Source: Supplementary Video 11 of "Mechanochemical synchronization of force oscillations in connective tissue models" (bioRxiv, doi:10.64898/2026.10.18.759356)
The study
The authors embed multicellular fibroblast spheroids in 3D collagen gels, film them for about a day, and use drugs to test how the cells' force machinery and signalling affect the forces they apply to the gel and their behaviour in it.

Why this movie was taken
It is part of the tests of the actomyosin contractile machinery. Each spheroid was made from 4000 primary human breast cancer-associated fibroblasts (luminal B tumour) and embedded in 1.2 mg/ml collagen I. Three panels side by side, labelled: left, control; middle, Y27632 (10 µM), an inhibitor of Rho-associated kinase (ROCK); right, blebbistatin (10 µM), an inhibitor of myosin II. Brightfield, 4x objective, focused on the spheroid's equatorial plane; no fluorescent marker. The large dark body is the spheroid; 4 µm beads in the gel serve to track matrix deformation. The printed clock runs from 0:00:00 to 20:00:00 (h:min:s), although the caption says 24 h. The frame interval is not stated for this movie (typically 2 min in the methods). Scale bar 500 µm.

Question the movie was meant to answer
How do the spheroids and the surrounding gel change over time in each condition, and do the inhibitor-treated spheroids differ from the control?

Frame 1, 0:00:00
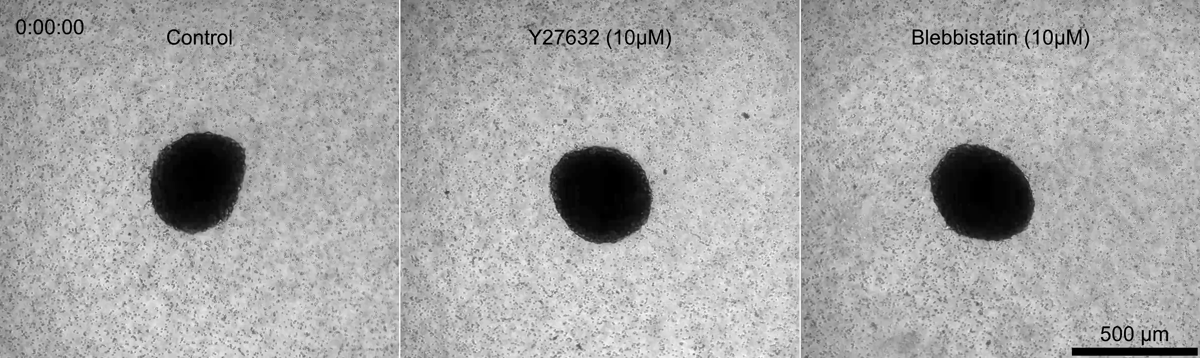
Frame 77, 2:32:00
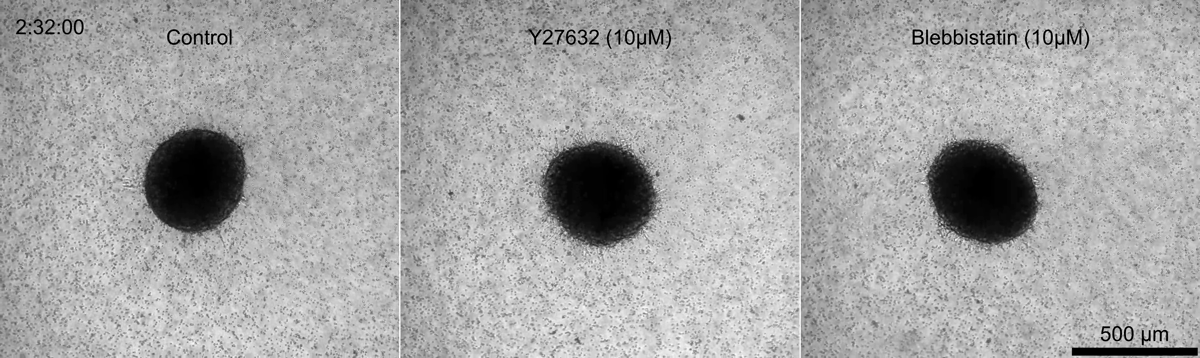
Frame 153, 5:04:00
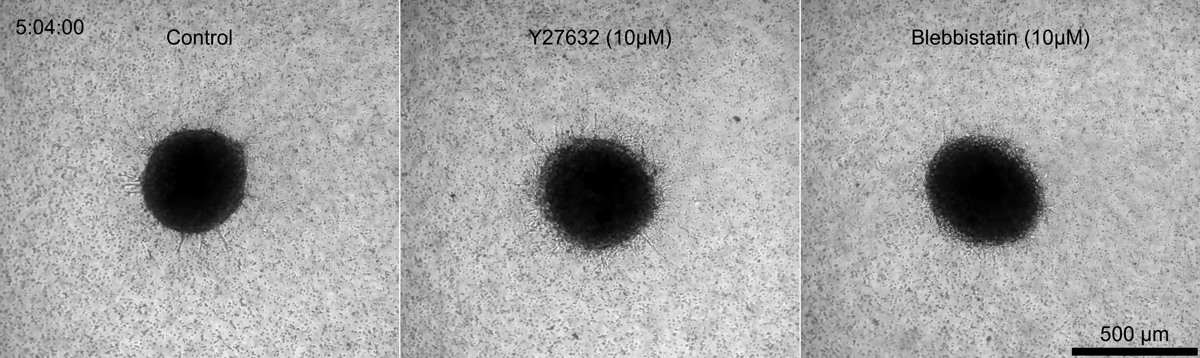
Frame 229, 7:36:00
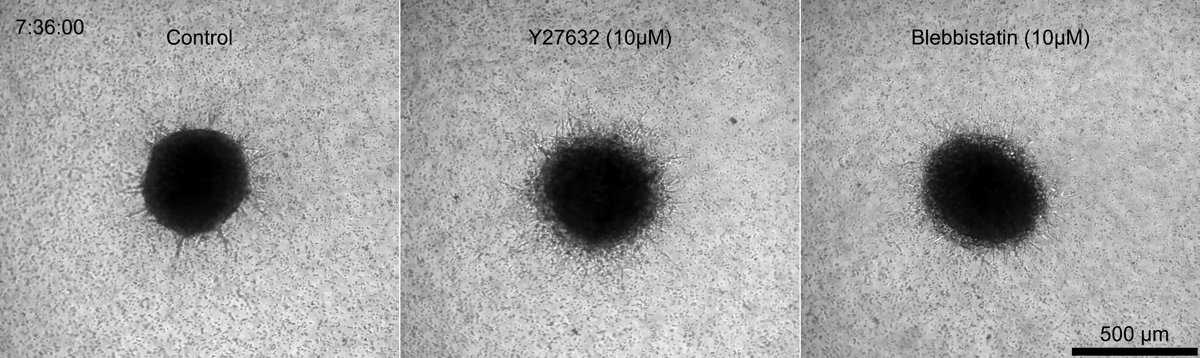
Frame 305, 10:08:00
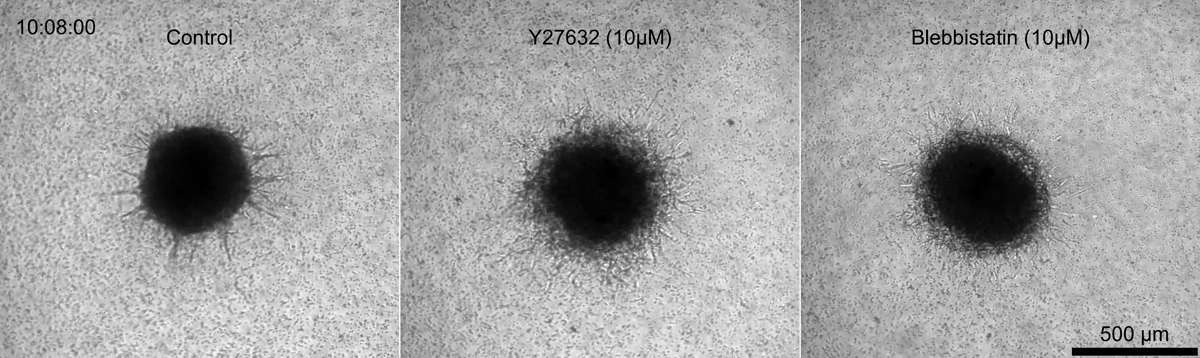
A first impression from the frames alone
Control cells reel gel inward while their own spheroid widens, before strands are visible. Bead motion in the notes shows gel 400-600 µm away moving inward from the first minutes, by about 60 µm by 2:32. Meanwhile the control body widens by about 6% and its early margin shows almost no strands. Shrinkage of the ball therefore cannot supply the pull. If near gel moves at least as far as distant gel, collagen must be taken up at or near a surface that is advancing. Surface cells are probably gathering fibres hand over hand, packing them against or between themselves, through processes too short to resolve at 4x. Out-of-plane gel flow is an alternative. The background does not explain how a swelling spheroid draws matrix in.

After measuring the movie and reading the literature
Fibroblast ball pulls gel inward without shrinking
Within minutes a ball of fibroblasts starts drawing in collagen from over half a millimetre away while its outline, seen in one plane, grows slightly, so a shrinking ball is not what pulls the gel; the same has already been described for tumour-cell balls.

What is missing comes first. One focal plane cannot show where the drawn-in collagen goes; a bead-count test for vertical flow was inconclusive; and the one confocal movie did not repeat the widening.

A spheroid of fibroblasts in collagen begins hauling gel inward as soon as filming starts. In the control, gel 80-450 µm from the margin moves in by 63-66 µm in 152 min, and gel 450-650 µm away by 53 µm. Meanwhile the body's radius rises from 192 to 203 µm, mostly along its short axis. The first reader's central observation is right. Two parts are not: fine processes and radial fibres are visible by about 40 min, and within 80 µm the gel moves less, because it meets the margin or cannot be tracked. Kymographs show bead streaks running into the dark edge.

Five of five contractile brightfield spheroids in four movies draw gel in by 54-95 µm with no net loss of outline radius at about 150 min. Widening varies from 3 to 19 µm and is not tied to pull: with blebbistatin the body widens 12 µm while gel moves 5 µm, with the ROCK inhibitor 13.5 and 28 µm (one spheroid each), and healthy fibroblasts pull 54 µm while widening 3 µm.

In SI Video 7, fibres converge on surface points and margin reflection rises from about 1.0 to 1.4-1.5 times far gel, favouring pile-up. But that edge retreats 9 µm, the sample sinks, and membranes also reflect. Myosin-dependent pull is supported; packing of collagen at the surface, the part played by short processes and the cause of widening are inferred. 'Hand over hand' gathering is not resolved.

The paper reports immediate inward forces and plots displacements near one body radius by 20 h, which implies take-up at the surface; I found no statement of it, and its force analysis omits the near zone. I did not open Extended Data 15-17 as images. The phenomenon is not new. Ang et al. saw gel move inward while spheroids expanded, named the apparent contradiction, and invoked cell-matrix traction with surface tension and fluid flow. Kopanska et al. described growth with simultaneous inward pull, condensing collagen at the surface. What remains is a fast fibroblast example and a single-spheroid hint that widening survives drugs that remove the pull. Bead tracking in 3D with labelled membranes would settle where the collagen goes.

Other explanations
1. Vertical gel flow or flattening of the body (about 20% as main account of the lost shell). For: one plane only, spheroids lie at the join of two gel layers, and they sink in SV7. Bead counts in followed rings do not rise as purely spherical inflow would predict (about 13-19% expected, inference): 63 to 60, 94 to 78, 118 to 109 at the loosest threshold; 43 to 38, 55 to 60, 83 to 76 at the middle one. Against: they do not collapse either, the highest threshold mixes falls and rises (25 to 19, 19 to 31, 36 to 41), and counts of 20-120 carry 10-20% error. Not excluded.
2. Outline widening is processes, beads or rounding, with cell mass constant (about 40% as contributor). For: gain is mostly in the short axis; SV2 barely widens while pulling 54 µm. Against: blebbistatin widens equally without bead influx. The body still does not shrink in plane.
3. Surface tension plus water flow in the gel (elastocapillary, Ang 2024), about 10% as main pull. For: same opposite motions. Against: pull nearly abolished by blebbistatin, though myosin also sets surface tension, so not separable here.
4. Edge retreat as a supply: in SV7 the 9 µm retreat could supply up to about half of its 13-21 µm gel motion. It cannot in the 5 brightfield spheroids.
5. Drift, focus or gel swelling (under 3%): radial on all sides, near absent in the blebbistatin panel.
6. Closing of an initial fibre-poor gap, about 15 µm wide in SV7 at t=0. Too narrow for 66 µm, could absorb part.

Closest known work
Nearest: PMC11069407 (Ang 2024, opening and passages read). Glioblastoma spheroids made to expand still draw far gel inward before migration and collect beads and ECM at the surface; authors name the outward-body/inward-gel incompatibility and explain it by cell-matrix traction plus surface tension and poroelasticity. Same puzzle and much the same answer. Differs: drug-induced swelling; their untreated spheroids contract.
PMC4896628 (Kopanska 2016, passages read): CT26 colon carcinoma spheroids grow while pulling collagen inward; close gel is pushed out, gel about 30 µm further is pulled in, and collagen condenses at the surface. Differs: growth by proliferation over a day, hourly imaging.
PMC7192581 (Mark 2020, passages read): same laboratory and assay; inward fields in every spheroid, about 200 µm near the surface at 24 h; notes growth could push outward but never saw it. Modelled as an inclusion under negative pressure.
PMC12242829 (abstract only): model in which contracting linkers densify the network around a spheroid.
Hand-over-hand fibre pulling: from memory, not opened; one search did not return it.
LEFT AS NEW: only a fast fibroblast example, and a one-spheroid-per-drug hint that widening and pull come apart.

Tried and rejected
Unmasked tracking gave stalled displacement near the body, partly because windows overlapped the dark edge; the masked repeat kept the trend but stays weak within 50 µm. Bead counting for vertical flow was inconclusive. The SV7 edge trace and patch tracking mix drift with real motion; its patches moved in 13-21 µm by 120 min, then partly back. That swelling and reeling are one process was rejected: blebbistatin widens without pull, SV2 pulls almost without widening. SV9 panels are too small to track near the margin. ED15-17 left unopened.

